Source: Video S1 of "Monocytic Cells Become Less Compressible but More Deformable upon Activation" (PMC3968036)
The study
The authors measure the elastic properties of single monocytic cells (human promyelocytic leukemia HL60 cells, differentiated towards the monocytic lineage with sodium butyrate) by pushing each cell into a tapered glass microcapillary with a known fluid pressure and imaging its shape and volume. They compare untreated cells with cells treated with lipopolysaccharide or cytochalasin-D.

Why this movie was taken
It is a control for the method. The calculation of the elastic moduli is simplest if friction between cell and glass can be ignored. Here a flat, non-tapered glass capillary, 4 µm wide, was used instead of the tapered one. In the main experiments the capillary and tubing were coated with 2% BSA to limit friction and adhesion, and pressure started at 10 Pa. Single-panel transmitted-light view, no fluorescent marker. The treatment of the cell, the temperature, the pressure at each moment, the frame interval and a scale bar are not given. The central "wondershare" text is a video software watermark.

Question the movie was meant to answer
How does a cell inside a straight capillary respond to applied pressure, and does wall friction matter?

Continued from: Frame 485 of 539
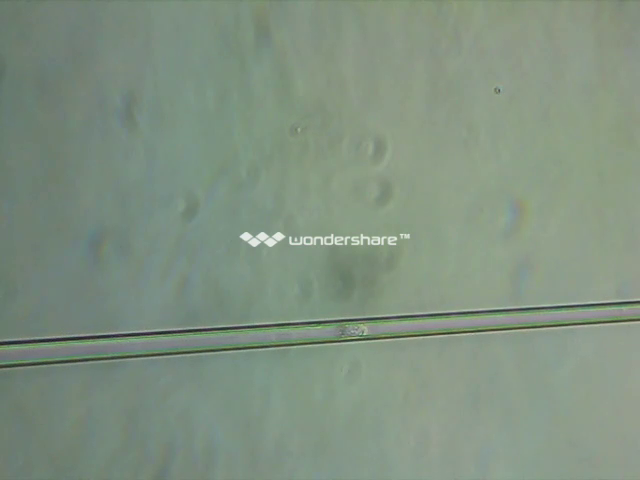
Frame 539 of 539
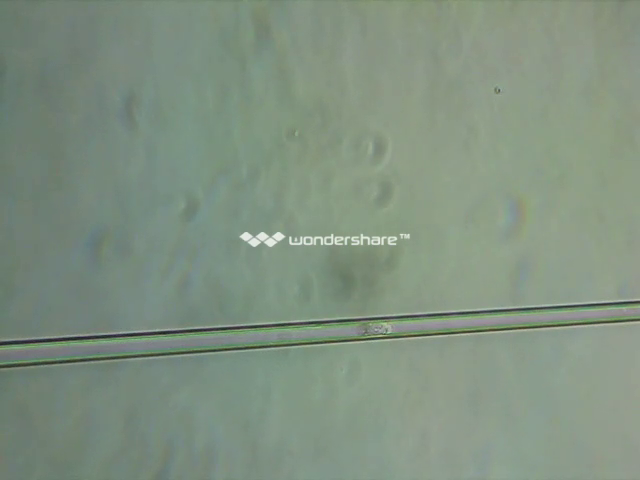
The cell is still sliding as an intact plug when the movie ends, gaining about four-fifths of its length, but it continues to slow, to about five-sixths of its pace in mid-run. Its total path now exceeds seven cell lengths. There is no stop, recoil or drawn-out rear, so discrete adhesions holding the membrane back remain unlikely.

The slowing comes with narrowing: the capillary's outline around the cell is about 8% narrower than where it rested, and the cell is roughly 6–12% longer. If the bore narrows in proportion, the cortex and contents are being squeezed mildly, and the cell presses harder on the glass, so drag or slight wedging could be taking up more of the push. In tapered capillaries a trapped particle blocks the flow and takes the full pressure difference (PMC10048562); this cell has not reached that state. A falling pressure would also slow it.

Taken together, the cell passed from rest to sliding without visible strain beforehand, which supports low friction for this cell. The late slowing shows that resistance need not stay constant, and without the pressure no friction value follows. The cell's small apparent size still limits how far the result extends to tightly squeezed cells.

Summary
A soft monocytic cell plugs a narrow glass bore. Its actin cortex, cytoplasm and nucleus would resist squeezing, while fluid pressure drives it and wall contact or drag opposes motion. In a taper, wedging would eventually balance the push; a straight bore should offer little wedging.

From frame 1 to about frame 97, the cell rested without visible strain, blebbing or crawling. It began sliding at about frame 98, reached full pace within roughly ten frames, and travelled just over seven of its own lengths by frame 539, with no resolvable stop or recoil. The pace was nearly constant until about frame 417, apart from a brief dip between frames 213 and 240, and then fell, to about five-sixths of its mid-run value by the end. The rear kept up throughout, so membrane contacts drew out no tail. The cell nevertheless became some 6–12% longer as the capillary's outline around it narrowed by about 8%. Passive transport by fluid is more likely than crawling, since no protrusion or polarised shape appeared, but pressure and real time are unknown, so neither the start nor the slowing can be tied to a particular pressure.

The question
Partly answered. The cell responds by sliding as an intact plug, not by deforming to a new resting position. Frames 95–109 show the start without visible strain beforehand; frames 109–539 show sustained sliding without a stretched tail. Wall friction therefore appears small compared with the forces needed to deform this cell strongly. In another device, one HL60 cell took about 10 s to enter a coated 7.5 µm constriction but only 0.83 s to travel through it (PMC4778142), which likewise suggests that deforming, and not sliding, can be the costly step.

The movie cannot measure friction, because the pressure is not given. Nor can it show that friction is negligible for the elastic calculation: the pace might be set largely by flow resistance of the whole fluid column, this cell looks only modestly squeezed, and the late slowing leaves room for drag that grows with confinement. Tightly wedged, stickier or differently treated cells could behave differently.

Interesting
First, the cell passes from rest to sliding without visible strain. Weak static adhesion could have yielded, or pressure may simply have been switched on. I am confident of the transition, not its cause. Synchronised pressure ramps, with and without BSA or integrin-blocking antibodies, would distinguish them.

Second, the curved contours and granules keep their places in the cell over successive frames, although single frames blur them, so the contents slide forward without tumbling. The gradual changes in texture over the whole run could be mild stretching or slow rearrangement. Confidence is good for the absence of tumbling and low for the identity of the rounded body in the leading half, which may be the nucleus. A nuclear dye and a surface-bound bead would identify it and show whether the membrane circulates around the contents.

Third, the cell slows and lengthens slightly as the capillary's outline narrows. If the bore narrows too, the control is not strictly taper-free, and the cell may be accommodating mild squeezing by extending along the axis, at the cost of more drag. The narrowing and slowing are clear; the lengthening is small, and the link between them is a guess, because a falling pressure or uneven frame timing could also slow the cell. Measuring the true bore with dye-filled fluid, at constant pressure and with cell volume imaged, would test this and would also check whether this cell is unusually small.

